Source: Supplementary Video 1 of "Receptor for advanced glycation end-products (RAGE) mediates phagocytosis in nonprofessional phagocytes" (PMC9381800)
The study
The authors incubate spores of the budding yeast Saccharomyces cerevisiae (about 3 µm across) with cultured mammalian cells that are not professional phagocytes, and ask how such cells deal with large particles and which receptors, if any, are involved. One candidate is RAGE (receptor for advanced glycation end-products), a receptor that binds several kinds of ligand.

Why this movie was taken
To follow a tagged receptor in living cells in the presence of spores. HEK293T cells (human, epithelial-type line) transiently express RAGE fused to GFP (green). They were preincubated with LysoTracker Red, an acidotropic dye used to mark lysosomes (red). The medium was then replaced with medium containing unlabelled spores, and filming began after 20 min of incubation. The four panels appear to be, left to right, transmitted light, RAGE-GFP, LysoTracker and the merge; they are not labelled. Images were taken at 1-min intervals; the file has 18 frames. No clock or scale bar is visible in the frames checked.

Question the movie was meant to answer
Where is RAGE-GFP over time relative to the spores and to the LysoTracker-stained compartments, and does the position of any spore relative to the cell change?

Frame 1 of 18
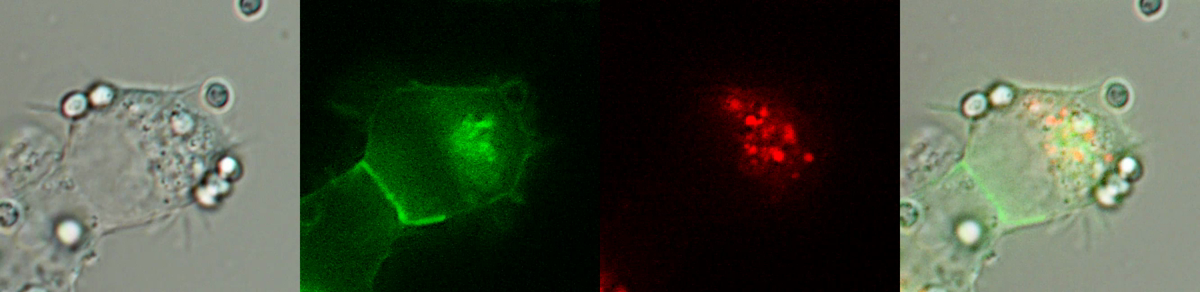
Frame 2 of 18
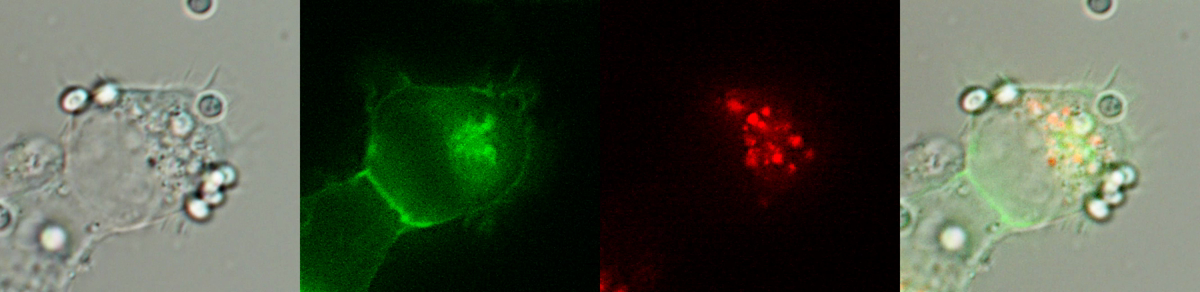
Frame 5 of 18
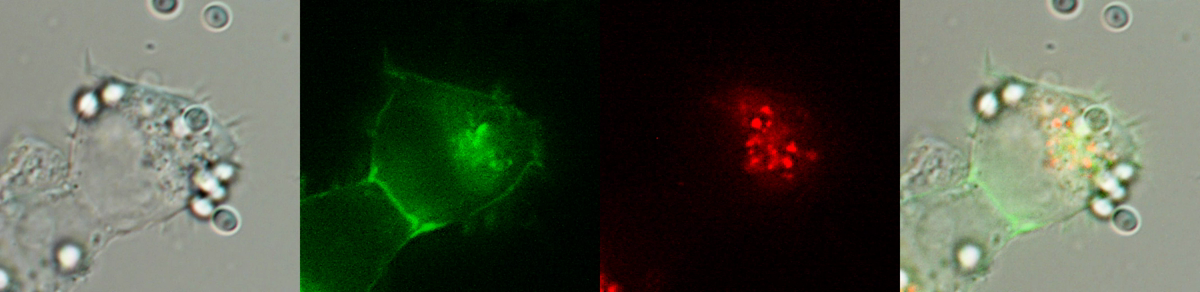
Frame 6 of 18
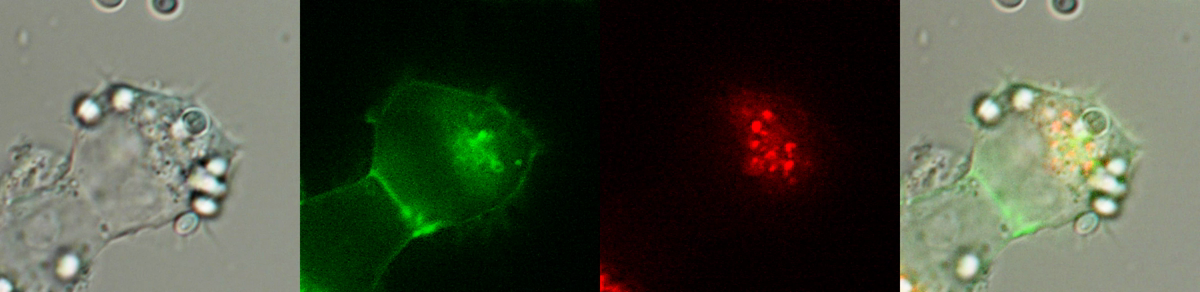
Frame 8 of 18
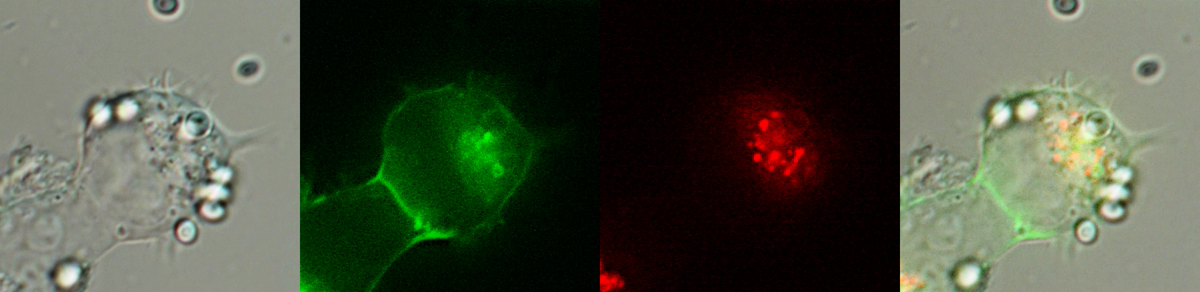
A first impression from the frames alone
The spore is ringed by membrane while still protruding, then drawn in by a fast step: wrapping and inward movement look separable. Seen: in frames 1-2 a thin RAGE-GFP ring already runs round a spore that bulges outside the main outline. By frames 3-5 the spore is a dark disc inside the outline, having moved a little over one spore diameter, mostly within about 2 min, and then nearly stops. Established: in zipper-type uptake, membrane advances round a particle as receptors engage, whereas in sinking-type uptake the particle descends with little prior wrapping. Inference: a non-professional phagocyte may first coat a 3 µm particle in a protruding sleeve, then pull the sleeve in as a separate, probably contractile or cortical-tension-driven step. Rounding of the cell edge contributes but does not explain the edge ending up outside the spore. One plane cannot show closure.

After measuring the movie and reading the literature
Yeast spore is ringed before being drawn in
In one human kidney-line cell, one yeast spore already ringed by receptor-tagged membrane at the cell edge moved about 5 micrometres inward within three minutes, but this single event in one focal plane cannot show that wrapping and inward movement are separate steps.

Whether wrapping and inward movement are separate steps cannot be tested here: filming opened with the spore already ringed, it moved in the first interval, and no movie shows closure in depth or any force. What follows rests on one spore in one cell.

The observation holds. A HEK293T cell takes in a yeast spore at the corner farthest from its neighbour. In frames 1 and 2 a RAGE-GFP ring runs all the way round the spore in the imaged plane while it still bulges at the edge. With a fair null, in which ring position is optimised everywhere, the spore scores 11.6 and none of 150 outline positions per frame exceeds 8.8; the side facing the medium is marked at 16-18, against at most 5.7. Other spores attached to this cell show no such outward ring, though most are out of focus. The spore then moves 1.3, 2.5 and 1.1 µm in successive minutes relative to the cell-cell junction and stalls (scale). Drift is much smaller than the early steps. Edge rounding contributes roughly 1-2 µm, and membrane ends up outside the spore.

The interpretation is partly supported. Outward ring contrast is as high before the move as during it (22.7, then 19-21), so in this plane wrapping does not advance with the movement. Against it, no wrapping and no pause were filmed, wrapping outside the plane is invisible, and an outer arc in frame 2 allows that the spore was already enclosed in a protrusion. A second spore, out of focus, also shifts inward in projection, but slowly over about 14 min with no fast step. The fast step is thus one of two inward shifts.

The paper says the spore was engulfed by RAGE-GFP before internalization, and Fig. 5f shows this event. I found no speed or two-step reading. Its inhibitors act on whole uptake. A referee disputed RAGE enrichment in this video.

The idea is known. Neutrophils push out around zymosan of the same size, then draw it in at about 2 µm/min by cortical tension and rounding (PMC3029235). In macrophages, movement from cortex to cell body fails while uptake proceeds after MRCKβ loss (PMC9485704). A 3-min course fits cup-type rather than 10-25-min sinking uptake (PMC7948798).

My judgement: a real sequence, its order already noted by the authors, and one new example of a known mechanical pattern. What drives the move is inferred. Fast z-stacks with an outside-only label would settle closure against movement.

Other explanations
1. Continuous zipper uptake: wrapping outside the plane, and closure, proceed together with inward movement. For: nothing is known outside the plane, only three moving intervals, no pre-move dwell. Against: in-plane ring contrast is flat from frame 1 to frame 5. About 25%.
2. The spore was already in a sealed phagosome in a protrusion, so the move is phagosome transport or collapse of the protrusion. For: closed ring in plane; separate outer arc in frame 2. Against: no second outer membrane resolved in frame 1. About 25%, as a sub-case of the best explanation; it would make wrapping and movement sequential.
3. The ring is lensing of out-of-focus haze by the spore, or membrane above or below it (live imaging used a camera rather than the confocal). Against: seven checks on attached spores and 300 optimised outline positions give no comparable outward ring. Most attached spores are out of focus, so they are imperfect lensing controls. About 7%.
4. The cell edge advances round a still spore. Against: about 5 µm relative to the junction. Below 5%. Edge rounding contributes roughly 1-2 µm.
5. Stage drift or refocus. Against: junction and lysosome shifts 0-4 px per frame, spore steps 12-17 px in the first two intervals. Below 3%.

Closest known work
PMC3029235 (opened by keyword) is nearest: human neutrophils with about 3.2 µm targets. Zymosan is first pushed out, then pulled in at about 33 nm/s, driven by cortical tension and rounding, with no evidence for a large motor pulling force. Same: target size, protrusion-then-inward order, inward speed, rounding. Differs: professional phagocyte and other receptors; zymosan there is pushed from below, while thin lamellae envelop antibody-coated targets.
PMC9485704 (opened by keyword): in retinal pigment epithelium MRCKβ/myosin-II guides wrapping, closure and contractile pulling; in THP-1 macrophages MRCKβ loss blocks movement of zymosan from cortex to cell body but not internalization. Same: distinct wrapping and inward phases. Differs: MerTK or FcR, slower, largely fixed time points.
PMC7948798 (opened by keyword): macrophage cups form in 2-3 min, sinking takes 10-25 min. The fast spore resembles the cup mode in duration.
Left as new: the order and speed for one spore in one RAGE-GFP HEK293T cell.
Seen as search abstracts only: PMC2991294, PMC8585483, PMC10030769.

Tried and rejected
My earlier statement that attached spores without a ring do not move in is withdrawn: one upper-left spore, out of focus, shifts inward slowly; its neighbour stays within about 1.5 µm of the edge; the lower-right cluster was judged by eye only. The first random-outline null was unfair, as its ring position was not optimised, and was replaced. The haze null in a check has the same weakness. Phase correlation of the top-edge spore was unusable for frames 1-3. Parallel-ray edge positions were too noisy for an exact split of edge and spore movement. The kymograph was uninformative. The fraction of angles brighter than both inside and outside does not discriminate once the spore lies in cytoplasm. LysoTracker contrast at the spore is small and uneven and outside this finding.

